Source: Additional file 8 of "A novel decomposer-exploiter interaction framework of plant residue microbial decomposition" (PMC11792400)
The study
The authors grow mixed fungal and bacterial communities on six ground, sterilised plant residues (corn cob, wheat straw, corn stover, cotton stalk, apple branch, palm fiber) in solid-phase culture at 28 °C. They study the roles of the two groups with sequencing, metabolic modelling and synthetic communities of isolated strains, grown as bacteria alone or bacteria plus fungi.

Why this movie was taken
It is a direct microscope view of fungi and bacteria growing together during residue decomposition, accompanying the authors' comparison of how the microbes spread through the residue. It is a single optical microscope view at 1000× magnification. No fluorescent label is mentioned. The caption says the crisscrossing structures are aerial fungal hyphae and the small, slightly greenish light points on them are bacteria. The species, which residue, culture age, frame interval and scale are not stated; no clock or scale bar is visible in the frames supplied.

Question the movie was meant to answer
Where are the bacteria relative to the fungal hyphae, and what, if anything, do they do over time?

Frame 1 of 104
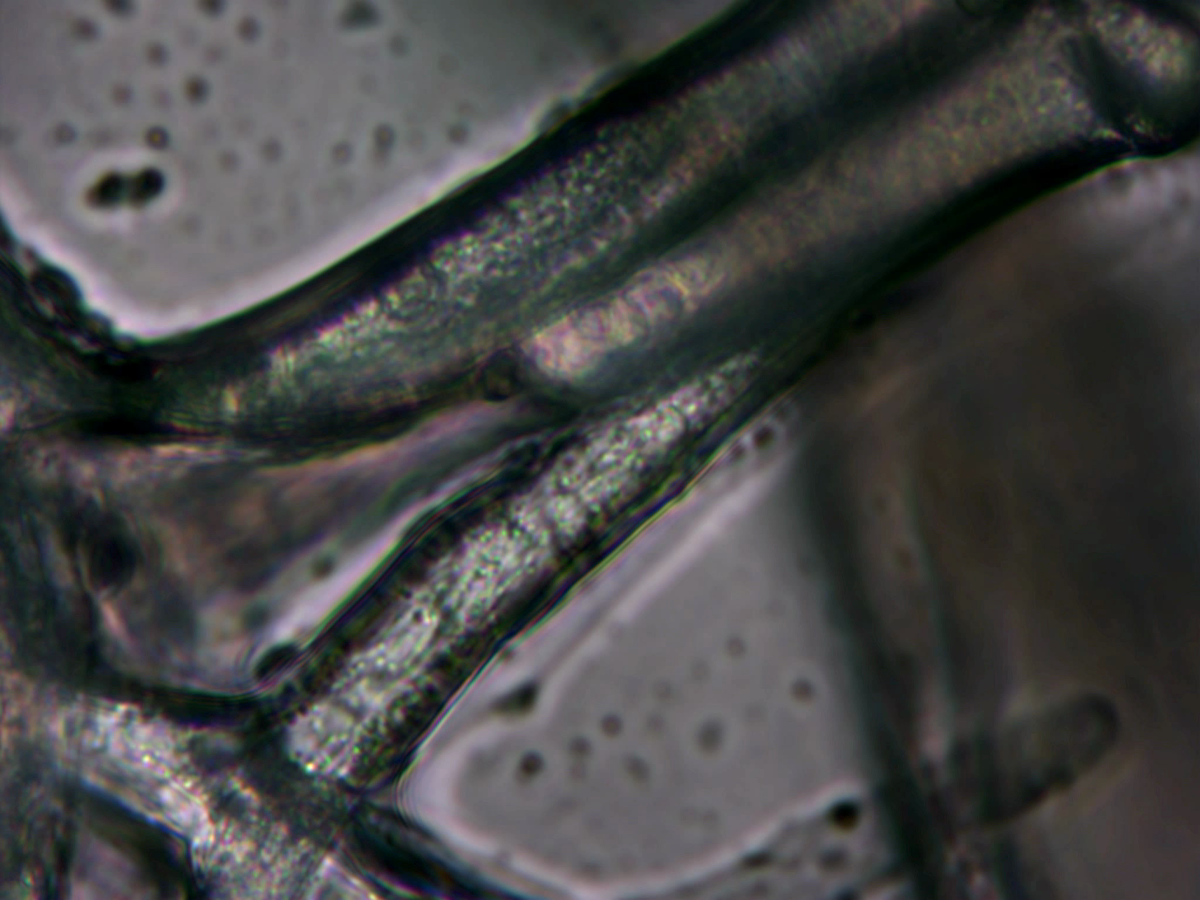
This is a small decomposer community in which filamentous fungi and bacteria share a plant residue. Fungal hyphae grow at their tips and secrete enzymes that cut cellulose, hemicellulose and, in some species, lignin into soluble products. Bacteria can feed on those sugars and on hyphal exudates, and add enzymes of their own. Most bacteria need liquid to swim, so air gaps in solid residue isolate them. In other systems, the water film along a hypha lets them cross such gaps, the "fungal highway". The movie can test whether bacteria here associate with hyphae and whether they move along them.

At the start, the hyphae already form a crossing, joined network spanning open spaces. Fine bright points, which the caption identifies as bacteria, crowd along the central hypha, the broad strand above it and the junction at its lower end, while the open spaces hold only scattered dark, round bodies of uncertain identity. The smooth, curved margins bordering these spaces are probably menisci of liquid held between hyphae. Without a label, some points could instead be granules or lipid droplets inside the hyphae, brightened by the hypha's own lens effect. One frame cannot separate these or show motility; the points' later movement is the evidence to watch.

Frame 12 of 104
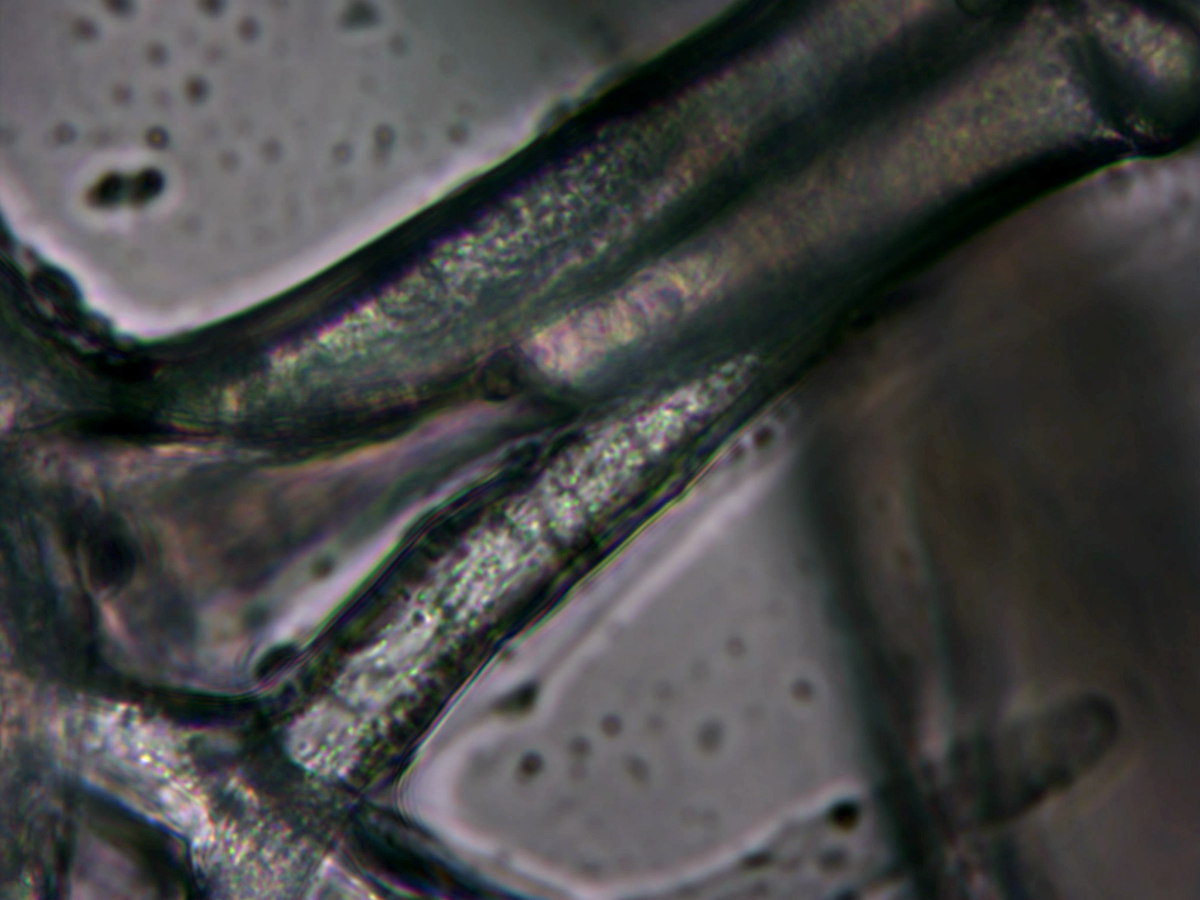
The bright points along the central hypha are mobile in two ways: most jostle in place, while some run along the hypha, nearly all toward the lower junction. The fine speckle rearranges while the hyphal walls and the dark round bodies keep their positions, so neither stage drift nor a focus shift is the cause. The runners keep to straight, parallel lanes and cover roughly half a point's width per frame. They stay within the hypha's margins, and the broader bright patches largely persist, so the contents are not moving as one mass.

Brownian motion can explain the jostling but not runs that favour one direction. If the points are bacteria, as captioned, they could be swimming along a thin liquid film or be carried by its flow. Granules drawn by cytoplasmic streaming or molecular motors inside the hypha would look the same. The fixed dark bodies are probably stuck to a surface, or are droplets, rather than free swimmers.

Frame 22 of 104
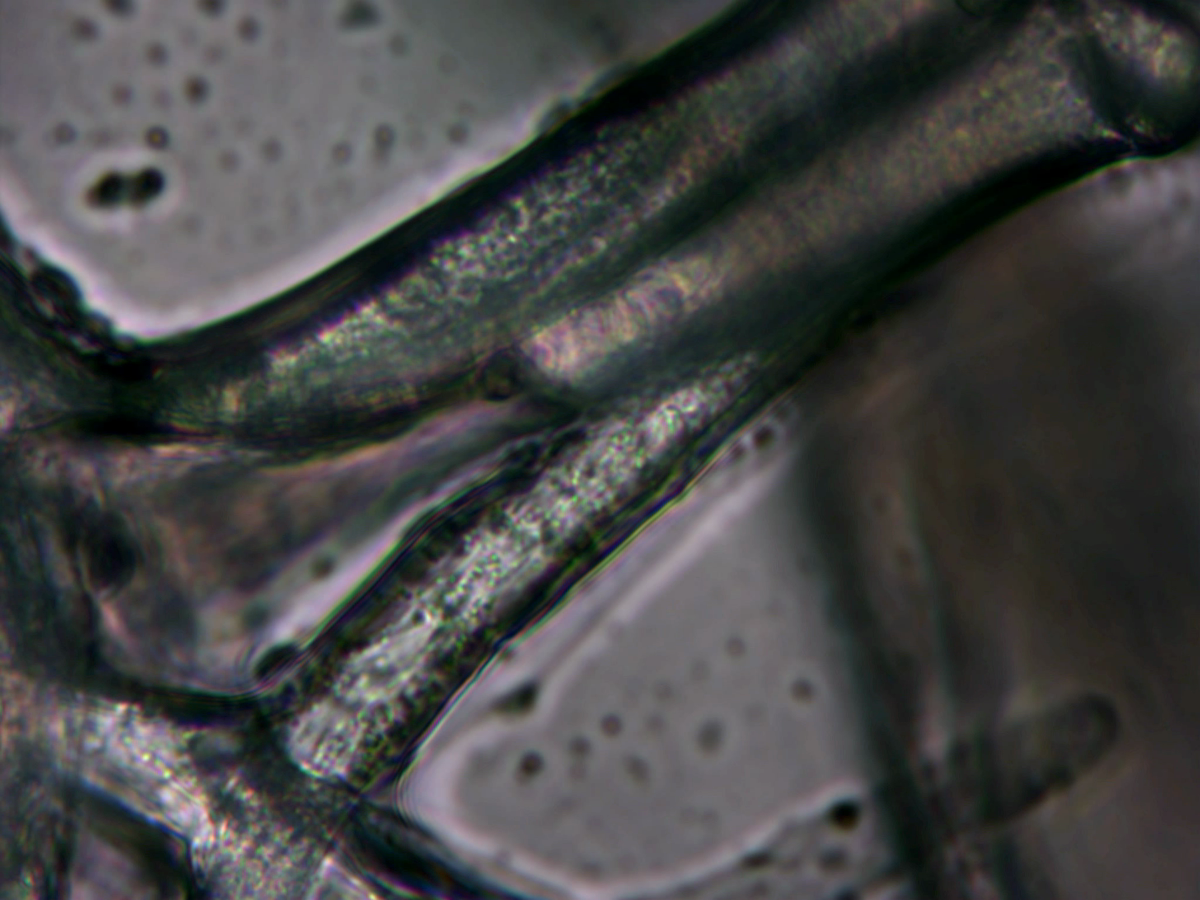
Points are still running along the central hypha toward the lower junction, while most of their neighbours shuffle in place. The runs follow straight lanes within the hypha's margins, and very few go the other way. The larger bright patches and the darker gaps between them stay mostly in place, with the gaps perhaps a little less sharp by the end, and no points stream into the open spaces. This argues against flow that carries the whole contents along, and for movement of a minority in narrow lanes, such as a thin film, a streaming layer or tracks.

The points in the broad strand above, and less strongly in the hyphae at the lower junction, also rearrange, while the banded patch beside them largely holds its place, so mobility is not unique to the central hypha. If these are bacteria, they are probably held in thin liquid by capillary forces and crowding, with some moving along it; intracellular granules still fit. The hyphae show no visible growth, so this interval records particle motion rather than colony expansion.

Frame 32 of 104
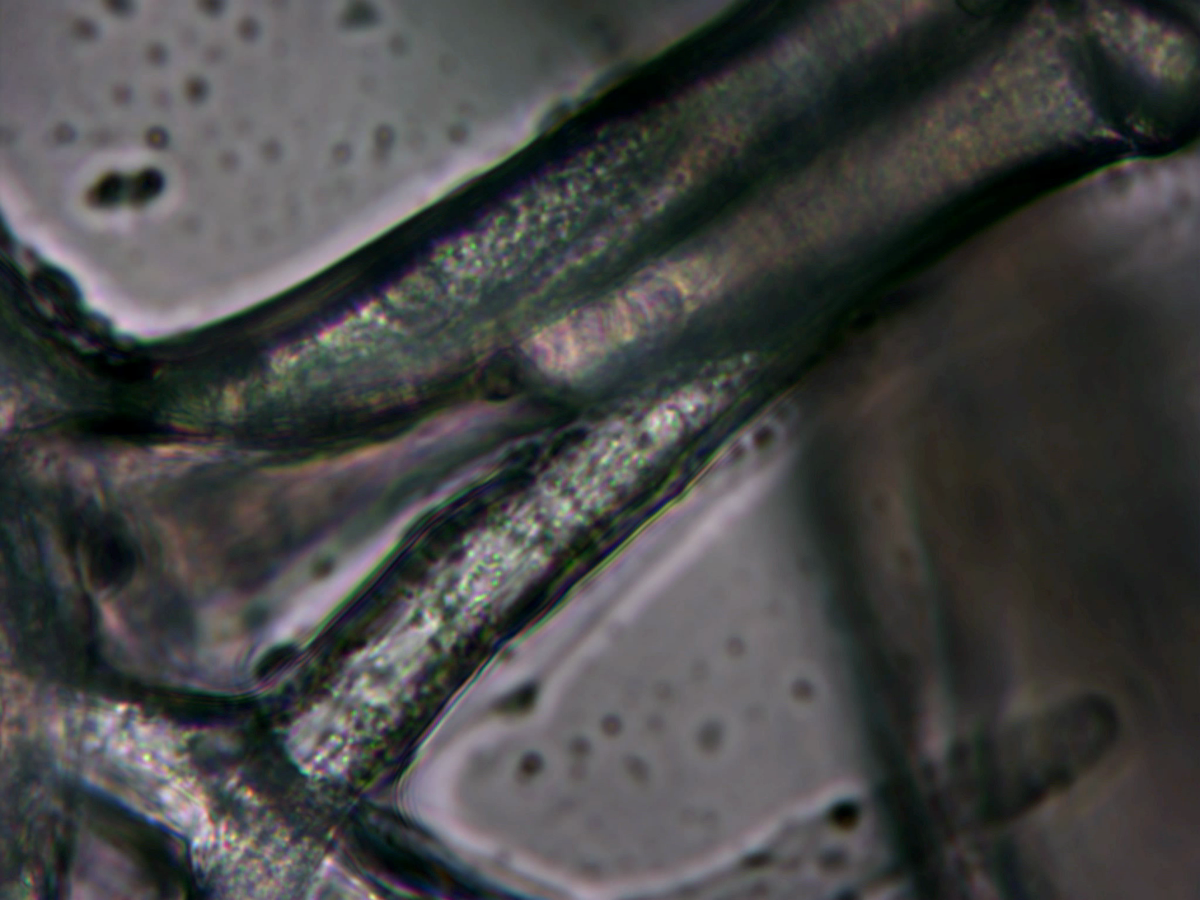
Transport toward the lower junction continues in the central hypha amid the jostling of the crowded points. One runner crosses the dark gap between the lower and middle stretches without stopping there, so that gap does not block its lane. The fine pattern differs at each moment, the strand's margins persist, the points in the broad strand above rearrange too, and the dark bodies in the open spaces stay fixed.

A jostling majority with a few straight runs is known from organelles: in Ustilago hyphae, about 95% of peroxisomes and lipid droplets move randomly, with the help of ATP, and about 5% of peroxisomes run along microtubules (PMC4895713). Bacteria can also swim along the liquid layer on hyphae (PMC5780524). A strong shared direction favours flow or aligned transport over swimmers moving independently, though swimmers all heading one way remain possible. Points that brighten and fade are probably turning or passing through the thin focal plane, so this is not evidence of division or death. Whether they lie on or inside the hypha remains unresolved.

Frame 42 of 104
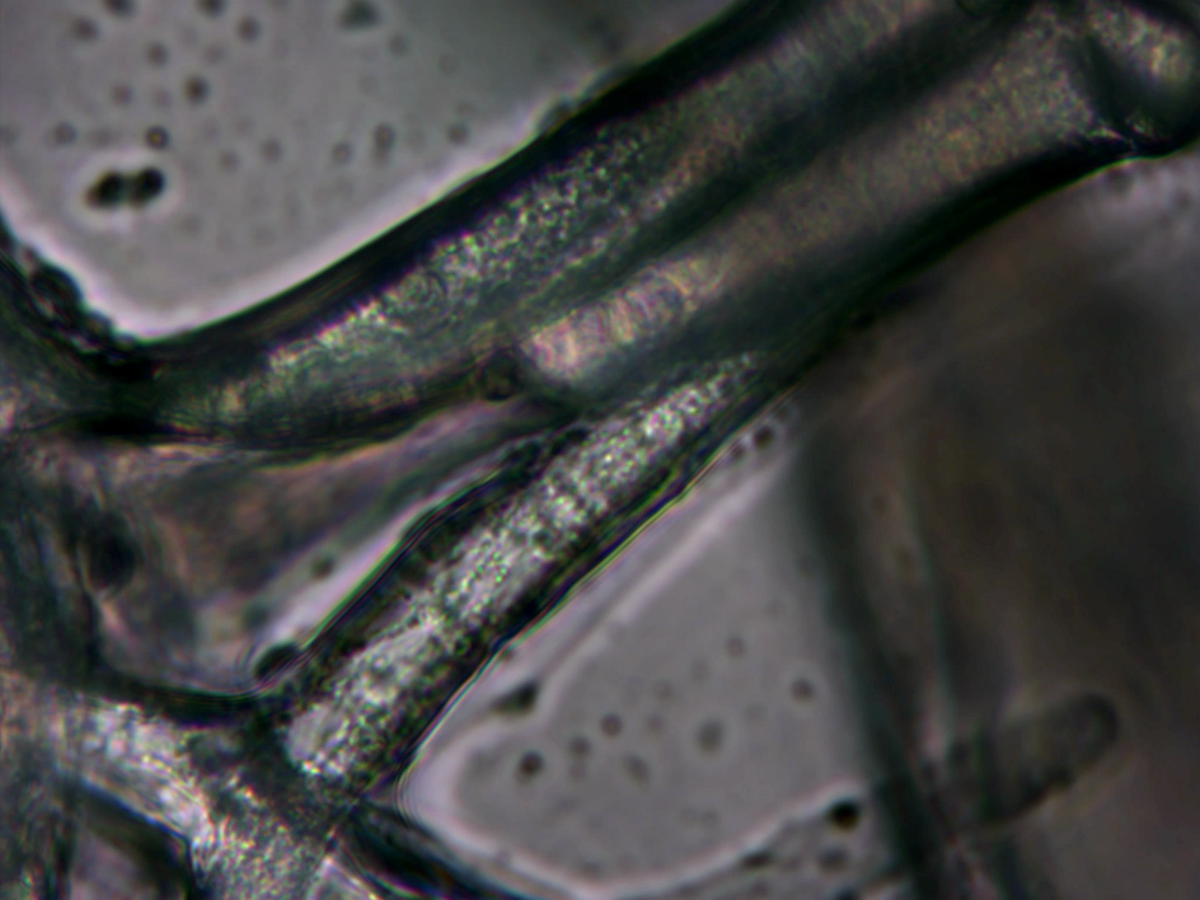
The crowded points are still mobile within the central hypha, but their packing has become patchier: the fairly continuous bright column in its middle stretch is now broken by darker crosswise bands, which become clearer over the second half of the interval. The hyphal margins and the fixed dark bodies keep their positions and sharpness, so a focus shift is an unlikely cause. Single points continue to run toward the lower junction, with none clearly running back.

Local crowding and thinning of particles, or a slight change in their depth, could produce the bands in the middle stretch. They form there without sweeping along the strand, so the runners pass while most of the packing stays put. The dark gap between the lower and middle stretches was already present and keeps its place, so it is the better candidate for a septum, the cross-wall of a hypha. If the points are bacteria, most of the population is redistributing over short distances while a few travel. Granules in the cytoplasm would look similar.

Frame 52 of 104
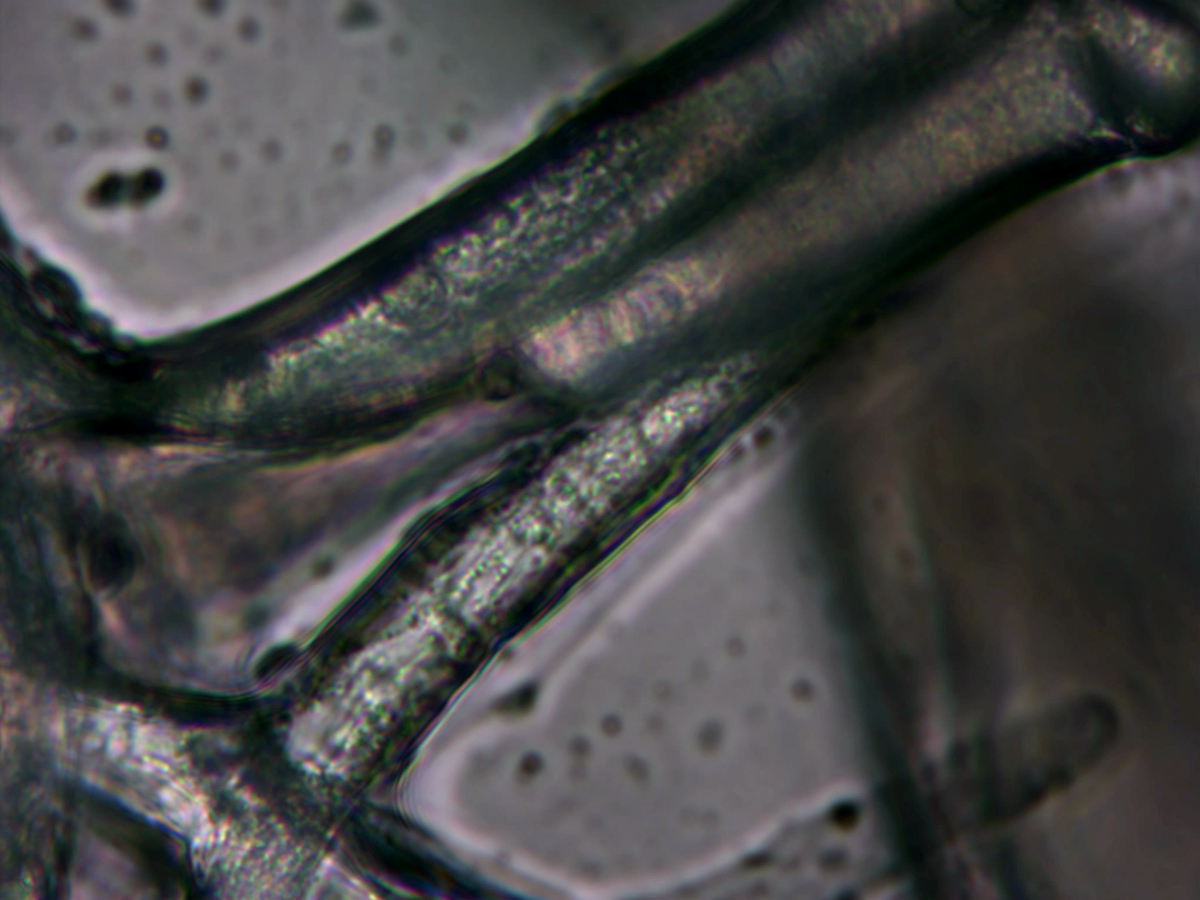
The points keep shuffling within the central hypha and some keep running toward the lower junction, while one crosswise dark line now behaves like a fixed structure. This line, between the lower and middle stretches, stays in place and sharpens across more of the strand while the points on both sides rearrange. A second line sharpens near the upper end late in the interval, whereas the bands between the two become more mottled and less regular.

The changing bands are probably uneven packing, but the persistent line could be a cross-wall, or a fold or constriction in the strand. A septum would be seen more clearly as particles in front of it thinned or a slight focus change exposed it. Septa need not stop traffic: those of Neurospora are perforated and let cytoplasm stream through (PMC2694278). The running points could therefore be granules inside the hypha even if the line is a septum, or bacteria passing over it in a film. No points spread into the open spaces.

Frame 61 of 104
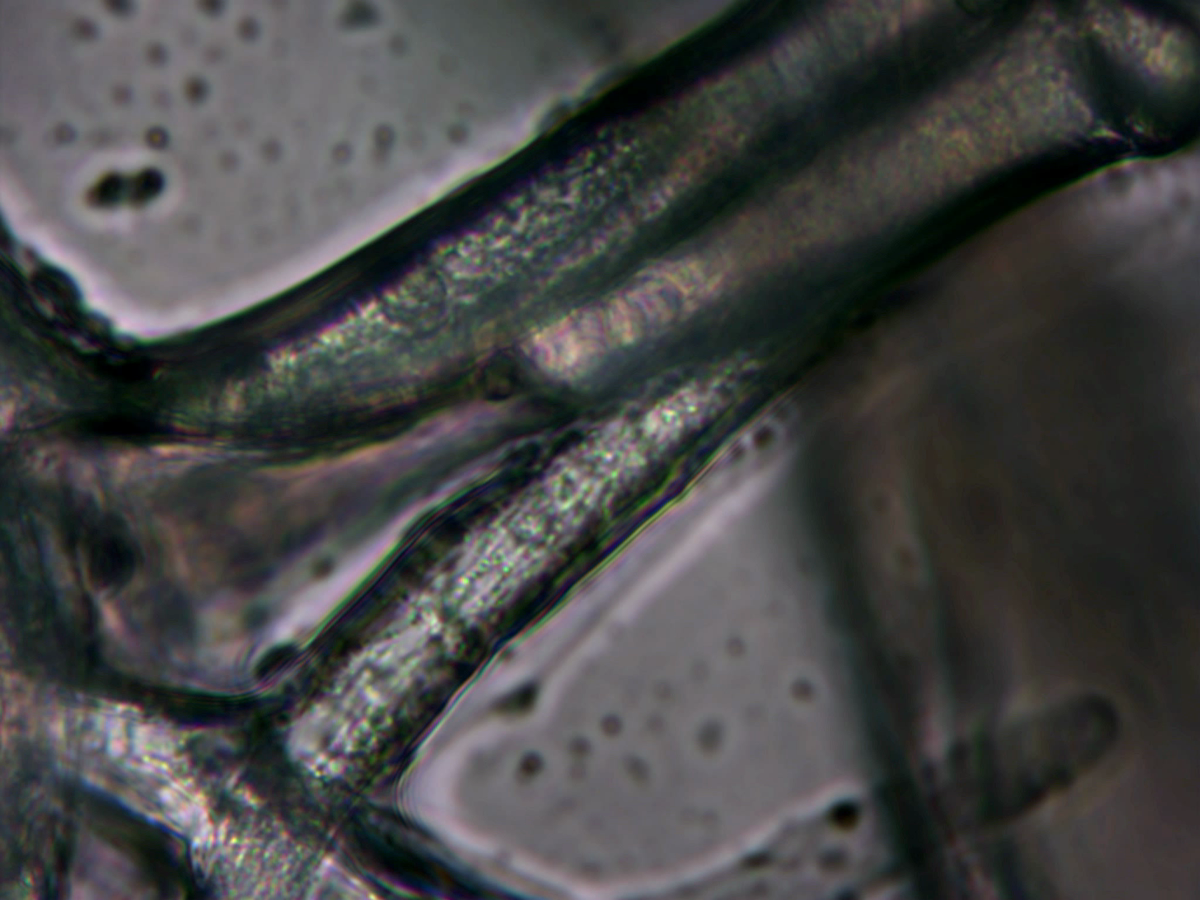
A runner crosses the lower cross-line of the central hypha and continues toward the junction, so whatever that line is, it does not stop traffic in this lane. Other points also run that way, while most shuffle locally. The crosswise bands in the middle and upper stretches blur into a more continuous speckled column, while the hyphal margins and the dark bodies stay fixed. Bands that form and then fade fit local fluctuations in packing or depth. The second line near the upper end also loses definition, so it was probably a gap between particles, not a cross-wall.

The lower line keeps its place, but it is now clearest as a dark notch at one side of the strand, with bright points across much of the rest. The crossing fits particles in a film over a fold or constriction, or organelles passing through a septal pore, but not a complete wall with the particles confined on one side. Whether the points are bacteria outside the hypha or granules within remains open.

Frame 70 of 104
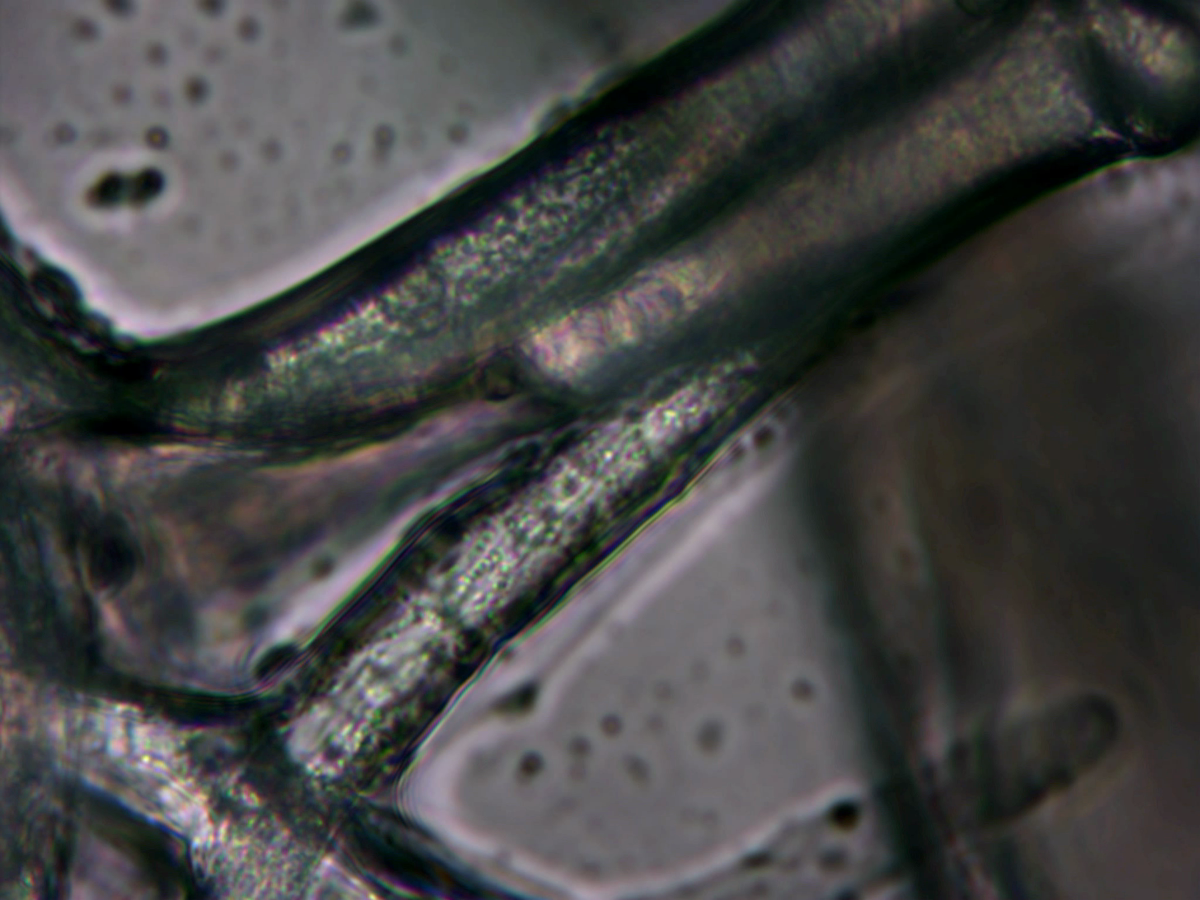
Some points keep running toward the lower junction, but not everything in the central hypha is mobile. A small ring-shaped body, now sharply outlined in its upper-middle stretch, holds its place while the fine speckle around it rearranges and others run in their lanes. It could be a vacuole or droplet inside the hypha, a cell stuck to its surface, or a feature of the wall. A moving minority beside a stationary body argues against flow sweeping all the contents along; narrow streaming layers, motor tracks or swimming in a film fit better.

The lower cross-line and its side notch also keep their place, with bright points still close on both sides. This supports a fixed fold, constriction or perforated septum, but does not settle whether the points are inside or outside. There is still no visible spreading into the open spaces or hyphal growth. The shuffling could be Brownian or driven, but the one-directional runs need flow, motors or swimming.

